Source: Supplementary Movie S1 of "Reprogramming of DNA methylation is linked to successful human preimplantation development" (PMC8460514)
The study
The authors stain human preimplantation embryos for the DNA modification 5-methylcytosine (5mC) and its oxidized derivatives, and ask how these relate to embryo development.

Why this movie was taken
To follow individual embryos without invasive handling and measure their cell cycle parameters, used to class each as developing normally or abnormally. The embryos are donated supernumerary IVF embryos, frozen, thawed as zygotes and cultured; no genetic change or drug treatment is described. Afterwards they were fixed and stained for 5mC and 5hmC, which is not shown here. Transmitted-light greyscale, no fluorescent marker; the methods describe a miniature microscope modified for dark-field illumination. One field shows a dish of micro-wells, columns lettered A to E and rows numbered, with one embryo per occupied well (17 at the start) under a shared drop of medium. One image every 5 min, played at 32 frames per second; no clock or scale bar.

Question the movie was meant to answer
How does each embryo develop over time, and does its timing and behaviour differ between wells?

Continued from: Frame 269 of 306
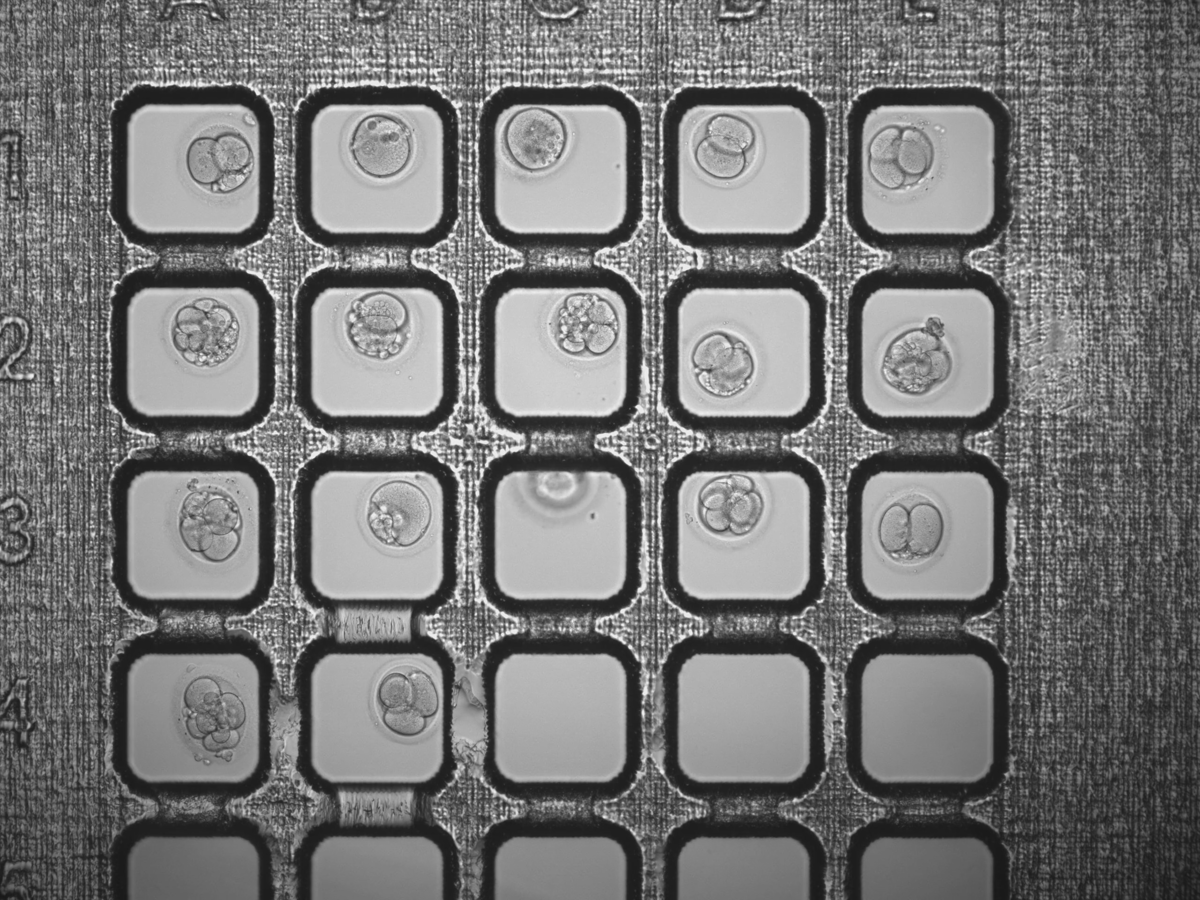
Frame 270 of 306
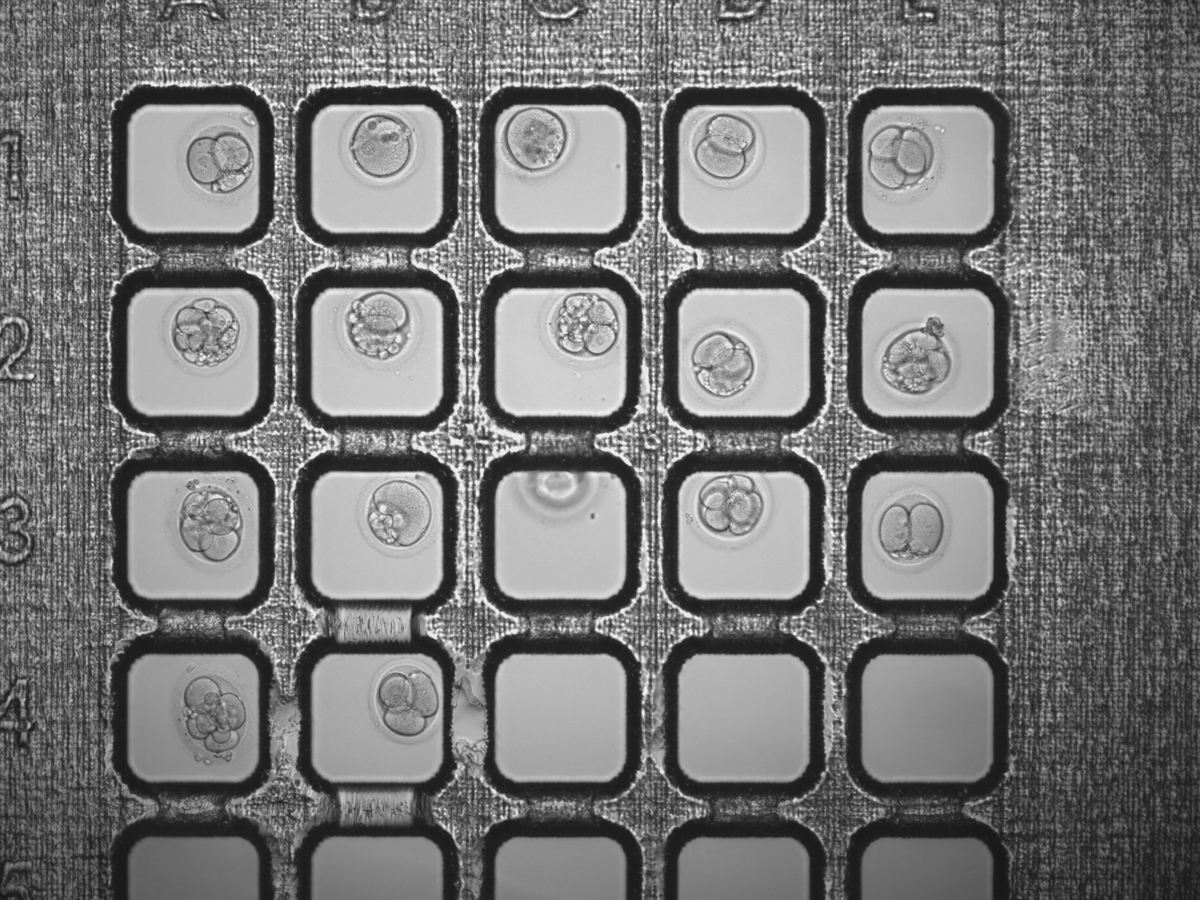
No embryo completes or starts a visible division in these five minutes, to about 1345 minutes. Cytokinetic furrows here have taken tens of minutes, so this is too short to tell pausing from arrest. E1 keeps its four newly formed cells, and D3's rounded blastomeres keep their boundaries with only slight shifts in shape, perhaps as the cortex relaxes and the cells settle against one another after division. D2's lobes are still separated by creases, but they do not show whether cytokinesis is complete.

C2's fragments and B3's single large cell are also unchanged, so neither shows rapid reabsorption or renewed contraction. B1 still contains a round body with several small nucleolus-like spots, away from its darker, smooth vacuoles, so it is probably a pronucleus or nucleus. Either B1 never entered mitosis or it rebuilt a nucleus without cytokinesis; the faintness of its earlier pronuclei leaves both open. C1 also remains undivided.

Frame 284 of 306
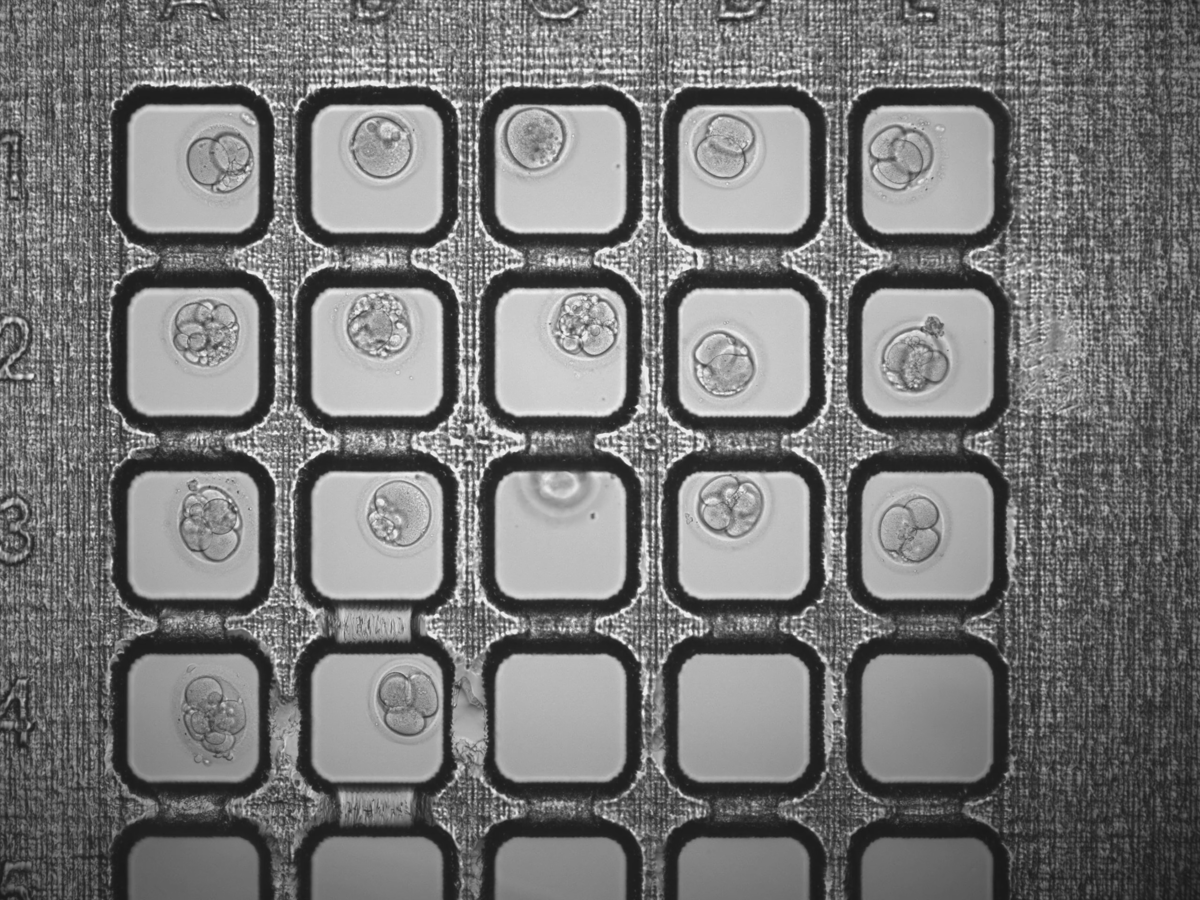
E3 begins its second round of cytokinesis, with only one sister dividing so far. Both blastomeres stay smooth until about 1370 minutes, then one lengthens, and three cells are apparent by 1400–1415, about 12.7 hours after first cleavage. Little cytoplasm is shed, so E3's early blebbing did not prevent another orderly division. Its partner has not followed yet, whereas E1's sisters divided almost together.

B2 takes the opposite course. Its large cell begins to buckle by about 1370 minutes and is replaced by a ring of small bodies around a larger central mass. An attempted mitosis with uncontrolled cortical pinching is plausible, but spontaneous fragmentation is also possible.

D3 loses some of its distinct boundaries and looks closer to three large lobes, so its cell count is less secure: cells may be overlapping, flattening together or merging after incomplete cytokinesis. E2 and D2 regroup into rounder masses, again showing reversible creasing. A1's large cell loses its visible nucleus between about 1375 and 1395 minutes, so it has probably entered mitosis again. B1 rounds up without dividing, its nucleus still present; C1 remains undivided.

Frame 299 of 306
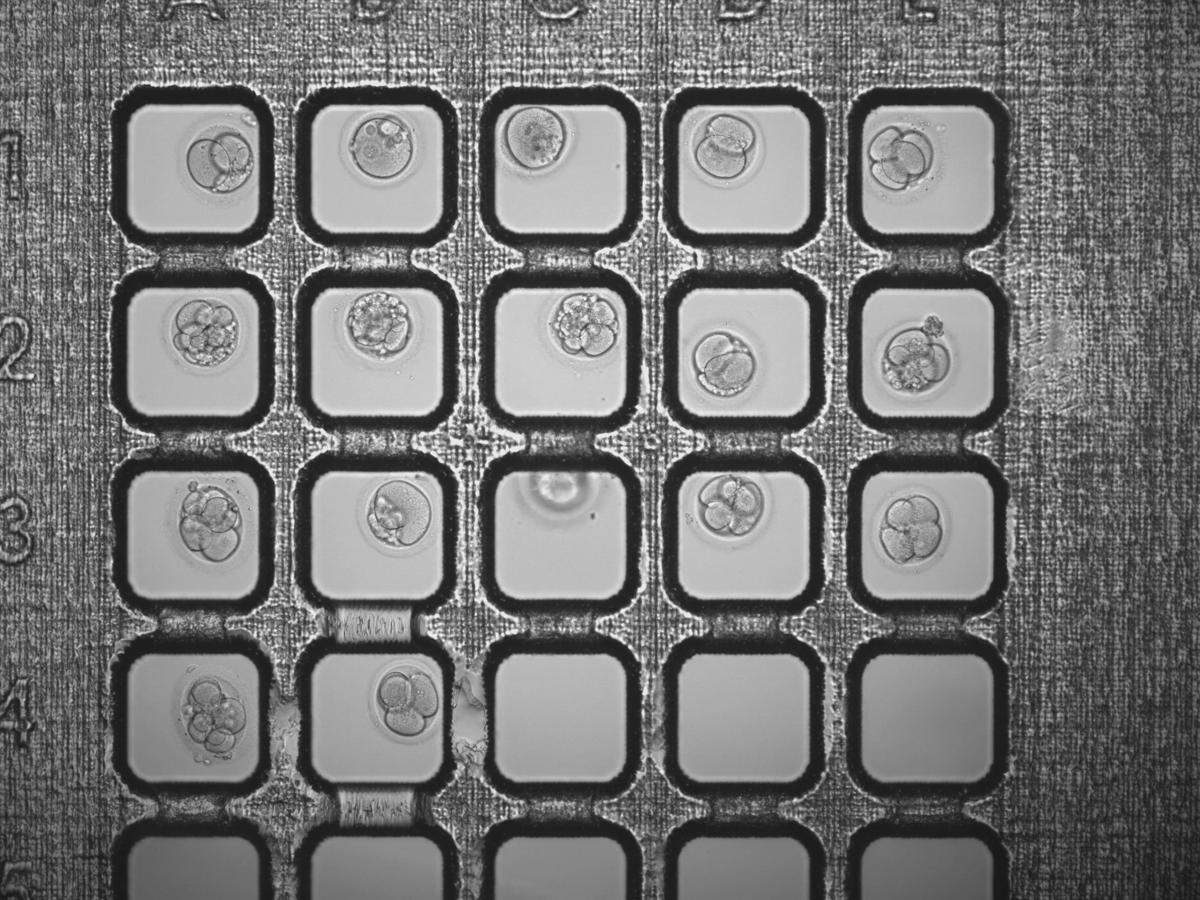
E3 completes a clean second division round. Its remaining large blastomere furrows at about 1440 minutes and partitions by 1450, leaving four similar, smooth cells that persist to 1490. The sisters divided only about 40 minutes apart, within the range of other human embryos (PMC7676704), so the lag I noted was ordinary asynchrony. Despite the earlier blebbing, E3 evidently kept working spindles and contractile rings.

E2 is less orderly. Two cells with smooth outlines stay on either side of a granular core that was already present at 1415 minutes, and the cluster becomes more clumped while one of those cells shrinks in outline, so its second division round probably left some cytoplasm as fragments, although nuclei cannot be seen.

D3 again shows four rounded lobes, so overlap or flattening explains the earlier blurred boundaries better than merging. A2 and B2 gather some fragments into larger bodies, suggesting partial reabsorption or rounding after contraction. D2's larger lobe becomes smooth and shows a straight dark band across it by 1490, possibly a furrow beginning. B3's large cell caves in again beside its fragments, while B1 and C1 remain uncleaved.

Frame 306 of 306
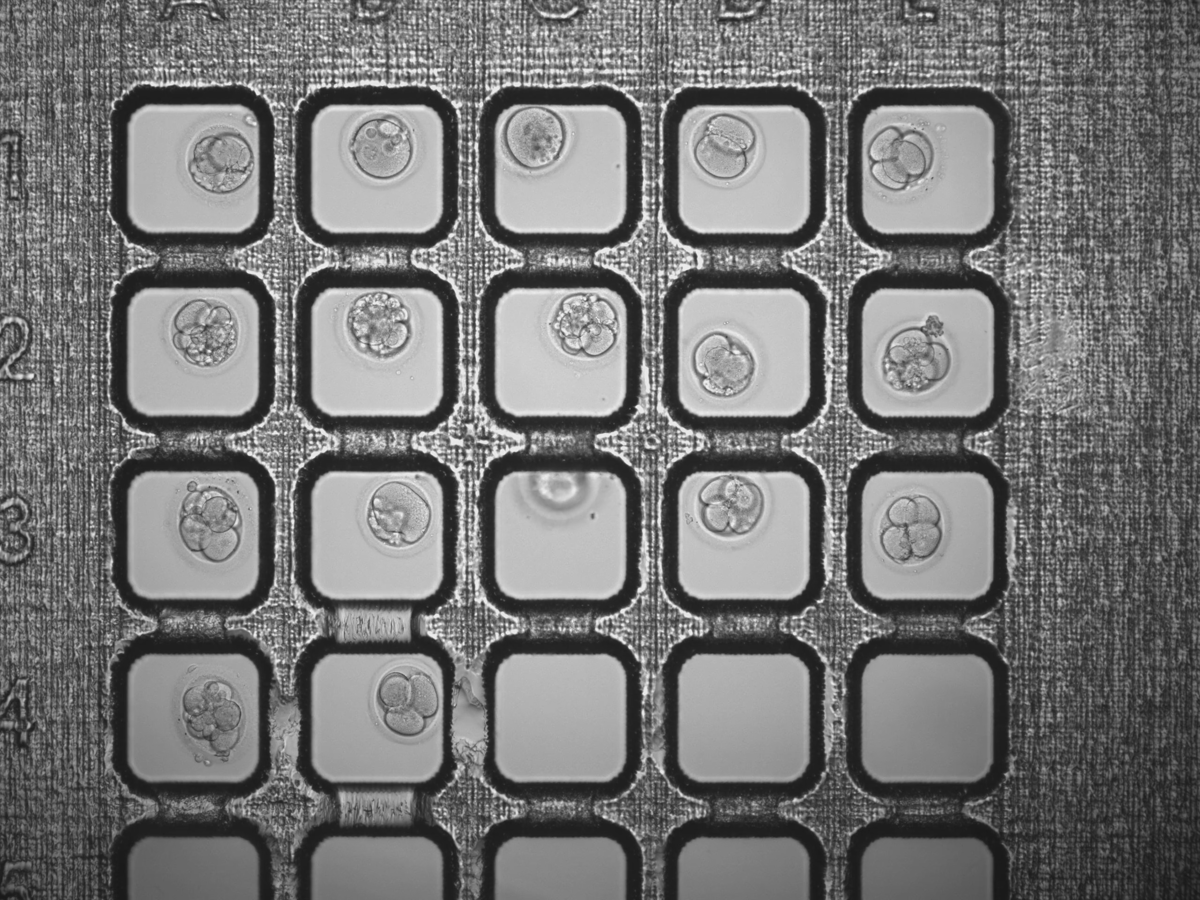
A1 begins a second division as the movie ends. Its rounded cell is smooth at 1510 minutes, carries a furrow at 1515 and is split in two at 1520, roughly 12.5 hours after its first split and about two hours after its nucleus disappeared. That sequence fits a real second mitosis; by 1525 the pieces are already creased and blebbing, so whether the partition lasts is unknown. D2's larger lobe, crossed by a band since about 1490, loses its smooth boundary and becomes irregular, which could be a furrow starting or another unstable contraction.

E3's four blastomeres stay smooth and only shift against one another, which supports completed cytokinesis, and E1's four also hold. B4 keeps three clear cells with another outline behind one of them, probably four in all. B3's large cell partly fills out again beside its fragments, while B2 and A4 keep remodelling theirs.

B1 ends uncleaved with a visible nucleus, and C1 uncleaved and vacuolated. About 25 hours from similar one-cell starts therefore gives orderly division, fragmentation or no cleavage, though visible partitions alone do not establish normal chromosomes.

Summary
Human zygotes divide inside the zona without growth, running largely on stored maternal products. In a normal first mitosis, pronuclear envelopes break down, a spindle forms and an actomyosin ring splits the egg. Of 17 one-cell embryos, 14 visibly partition or fragment, B1 and C1 never cleave, and C3 drifts out of focus but probably partitions near 1045–1100 minutes. First partitions spread over many hours, from A3 (140–160 minutes) and A2 (290–330, after an early notch at 100) to A1 and D1 (from about 755). Where pronuclear fading was visible, cleavage followed about 2.5 to 5 hours later: roughly three in D3, E1 and E3, more than four in D2 and A1. Many embryos also ruffle, bleb or shed cytoplasm, probably from excess or misplaced cortical contraction; A4 and B3 notch deeply while a pronucleus is still intact. Second divisions follow roughly 11–13 hours after the first: B4 probably reaches four cells by 1105 minutes, E1 four by 1320, and E3 four by 1450. Others, including A2, C2 and B2, break largely into small bodies instead. At 1525 minutes the cohort ranges from uncleaved to four smooth cells.

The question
Timing and behaviour clearly differ between wells. All start as one cell (frame 1); by frame 67 A2 and A3 are already fragmenting while most remain undivided, and by frame 134 E1 has two smooth cells while B2 is many-bodied. Frames 269 and 306 separate orderly E3, E1 and B4, heavily fragmented C2, and uncleaved B1 and C1. The movie answers the question only partly. Differences in first-cleavage time may reflect different stages at thaw, cell counts are uncertain where cells overlap or fragment, and C3 is barely readable. The recording stops before the eight-cell stage, shows neither chromosomes nor 5mC, and cannot settle developmental potential.

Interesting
First, visible partitions can reverse. B3's two cells lose their boundary at about 910–920 minutes, and D1's four or so lobes become two cells by 995. Furrow regression could leave binucleate cells. I am fairly sure of the merging, less of its cause; live membrane and DNA dyes with z-stacks would test it.

Second, several fragmenting embryos (A2, C2, E2) contract again about 10–14 hours after their first partition, near one cell cycle, and B2 after about 16. A cell cycle clock may keep triggering cortical contraction when division fails. This is tentative, because event times are blurred and A4 and B3 contract well before mitosis; a CDK1 or RhoA activity sensor with a nuclear label could test it.

Third, sister cells stay nearly in step where division is orderly: about 10 minutes apart in E1, about 40 in E3 and probably about 35 in B4, within the range of other human embryos (PMC7676704). B4's fourth cell is mostly hidden behind its sister, so its count is the least certain; z-stacks with a nuclear dye would settle it. E3 had blebbed earlier, so early blebbing alone does not predict failure.

